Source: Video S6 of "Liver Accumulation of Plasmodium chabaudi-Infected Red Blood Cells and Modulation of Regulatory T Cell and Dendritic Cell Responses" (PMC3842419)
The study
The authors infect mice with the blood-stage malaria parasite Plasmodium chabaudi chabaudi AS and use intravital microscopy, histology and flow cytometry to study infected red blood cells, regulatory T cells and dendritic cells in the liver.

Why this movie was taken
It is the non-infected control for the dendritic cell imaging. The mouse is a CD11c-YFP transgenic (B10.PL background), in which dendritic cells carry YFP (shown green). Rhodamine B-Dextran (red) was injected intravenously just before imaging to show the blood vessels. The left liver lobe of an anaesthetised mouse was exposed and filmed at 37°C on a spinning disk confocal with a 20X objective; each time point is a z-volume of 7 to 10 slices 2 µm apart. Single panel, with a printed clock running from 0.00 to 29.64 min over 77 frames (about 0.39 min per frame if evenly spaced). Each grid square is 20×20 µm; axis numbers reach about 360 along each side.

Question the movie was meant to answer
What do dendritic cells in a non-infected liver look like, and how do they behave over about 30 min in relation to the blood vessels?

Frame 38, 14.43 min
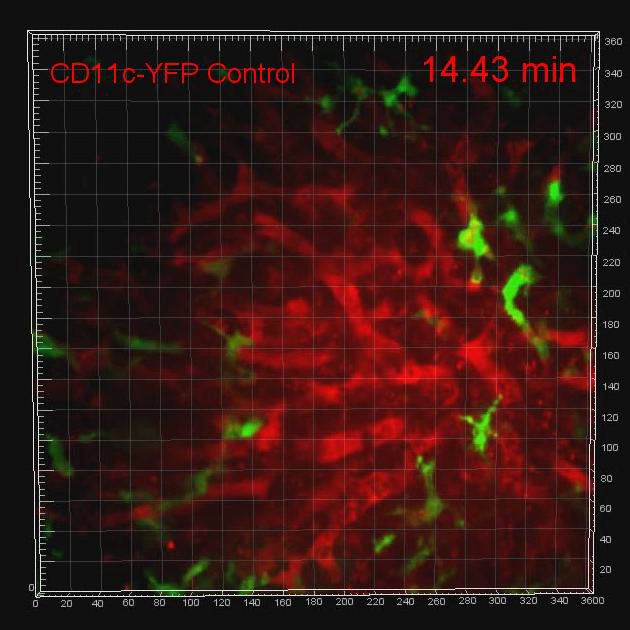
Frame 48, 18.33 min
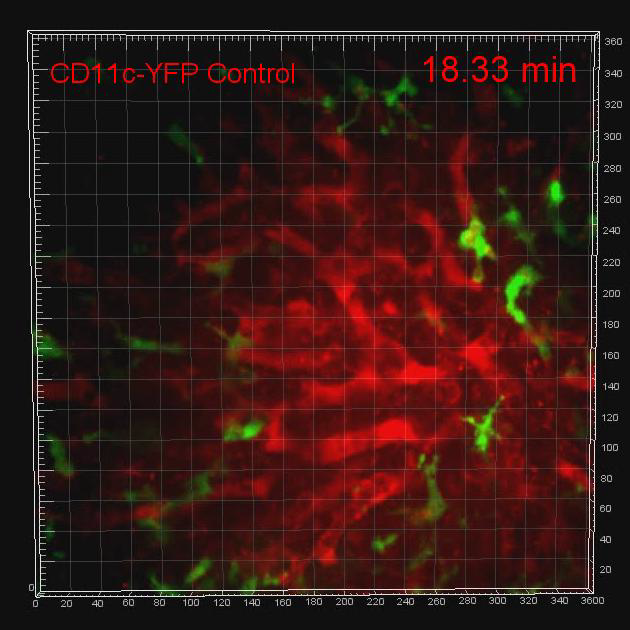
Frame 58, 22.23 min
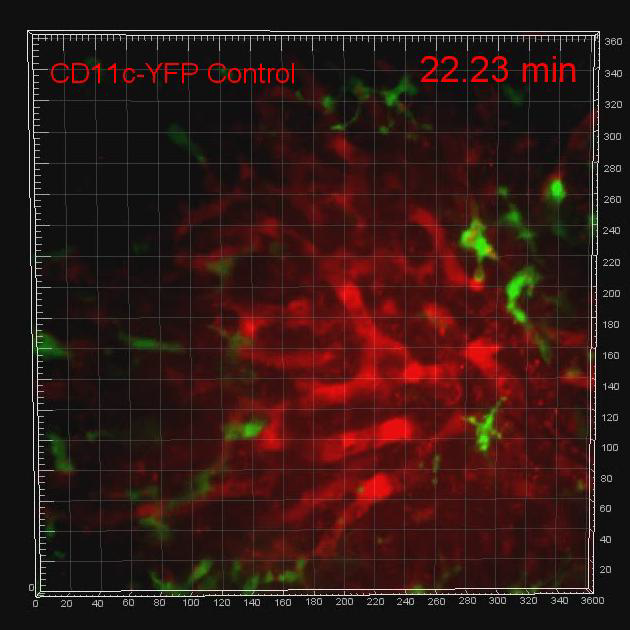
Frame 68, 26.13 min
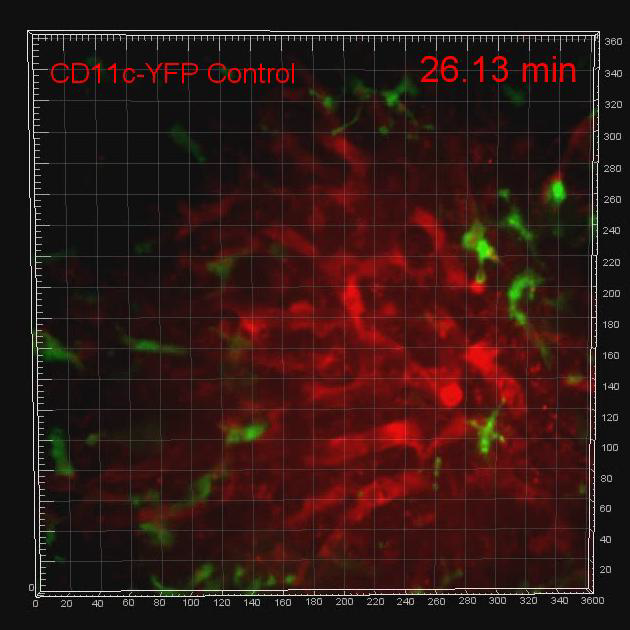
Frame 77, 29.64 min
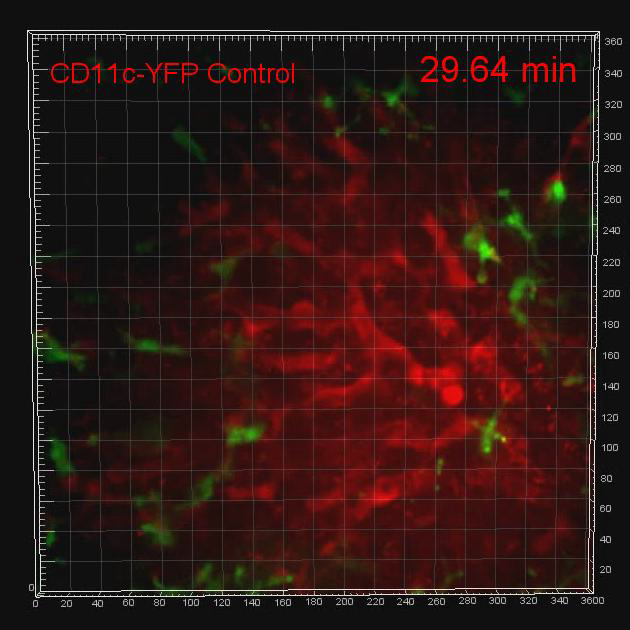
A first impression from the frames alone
A cell-sized dextran rim that persists for minutes fills abruptly into a smooth, bright round body and stays filled. Frames: a faint rounded rim is visible from about frame 40. It fills between frames 59 and 61 to a smooth disc about 14 µm wide, which stays among the brightest dextran objects while many channels dim, with a brief dark centre near 28.86 min in the notes. Its site matches the vessel end that lost dextran by 6.24 min, and late frames link it to the trunk. Inference: most likely a blocked sinusoid bend or cross-section that reopened. A rim stable for minutes fits a lodged cell better than passing blood cells. The alternative is a cell, bleb or leukocyte becoming permeable to dextran, since the outline is unusually round and retains signal.

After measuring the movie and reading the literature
Dark liver capillary end refills with dye
The round red body that appears suddenly late in the movie is most likely the end of a small liver blood vessel that was full of dye at the start, went dark for about 16 minutes and refilled within about half a minute.

Two tests that would settle the cause cannot be run: there are no raw z-slices to show a tube leaving the plane, and no dye or label for a dying cell or blood cells. A third, looking for a bright in-plane connection to the trunk, came out against the simple picture: at the first filled frame the best path drops to 122, and later only to 152-168.

The event itself is real, once in one animal. Core red intensity goes from 111-112 in frames 58-59 through 138 to 221 at frame 61 and stays near 230 except in frames 75-76. The body is about 12-14 µm across. A faint ring of similar size is measurable from frames 16-24 on. There is no field-wide change at that moment.

The most informative test asks what lay in this circle earlier. After drift correction on nearby dendritic cells, it sits on the rounded end of a dextran-filled vessel in frames 1-8: 98% of pixels are bright, matched by 1.2% of circles nearby and 0.25% over the field. A second local correction agrees; whole-field registration gives 70%, and no correction 25%, so the result depends on using local landmarks. Dextran left stepwise by about frame 22 with dark inclusions visible, the adjoining trunk refilled at frame 38 and this end at frame 61. Changing dark bodies appear inside it later, most clearly in frames 75-76.

I conclude that one sinusoid end lost dextran for about 16 minutes and refilled (about 0.82). The loss, the refilling and the earlier lumen at that place are seen. Packed red cells, a lodged cell, or stopped flow as the cause are inference. A lodged cell that lysed is unlikely but not excluded.

Abrupt switching of vessel segments also occurs elsewhere. Of 17 detector hits in three uninfected movies (this one, S3, S4), all viewed, 8 are isolated and clear, at least 2 in each movie; the other 9 are clustered in time, at the edge or weak. The rim-then-disc form recurred in 0 of 3 other informative movies. S1's 49 hits were not checked individually, so no rate comparison with infection is made.

The paper does not describe this event, but names transitory flow interruptions in infected liver, Video S1. Sinusoid clogging by red cells is discussed in PMC7351228 and reversible stalls are measured in brain in PMC12340613. What remains is one more example, in an uninfected liver, and a caution that such interruptions need counting in controls.

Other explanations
(a) A cell lodged there becomes permeable to dextran: about 0.08. For: round outline, preceding rim, one-step filling, no bright in-plane connection at frame 61. Against: the same outline was a dextran-full vessel end before; plasma-level brightness; changing dark bodies later, although these could be intracellular structure. DNA-dye test cannot be run.
(b) A bleb or vacuole filling: about 0.03. Against: same earlier lumen; no growth (half-radius 8-10 px throughout).
(c) A focus shift bringing another vessel in: about 0.06. For: slow drift of about 22 px over the movie and clusters of simultaneous steps at frames 29-30 show that focus may shift elsewhere in the movie. Against: no field-wide change at 60-61.
(d) Codec or rendering artefact: about 0.01. It persists for 17 frames and moves with the tissue.

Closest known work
PMC3842419 (source, opened) is nearest: transitory flow interruptions in infected mouse liver. Same class; differs in that this is an uninfected control and one segment is followed through loss and refilling.
PMC7351228 (opened): discusses transient clogging of sinusoids by erythrocytes; a model, no live event.
PMC12340613 (opened): brief reversible capillary stalls in mouse brain with red-cell flux measured; different organ.
PMC5958313 (opened): dextran exclusion and absent or intermittent flow near Listeria foci in mouse liver; infected.
From memory only: intermittent sinusoidal flow is described in classical in vivo microscopy; a search did not return it.
Left as new: only one more example, in an uninfected liver.

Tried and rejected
Disc-trunk coupling: r = 0.51, 0.52, -0.14 over 16 frames, not decisive. Bright path from disc to trunk: absent at frame 61, partial later, against the simple in-plane link. Footprint test under four registrations: strong with two, weak with whole-field, absent without correction. z-jump at 60-61: not found. Thresholded disc size merged with the trunk and was replaced by radial profiles. S7 as a second view: does not contain the site. Step counts are not used as rates; 9 of 17 hits in uninfected movies were set aside as clustered, edge or weak.

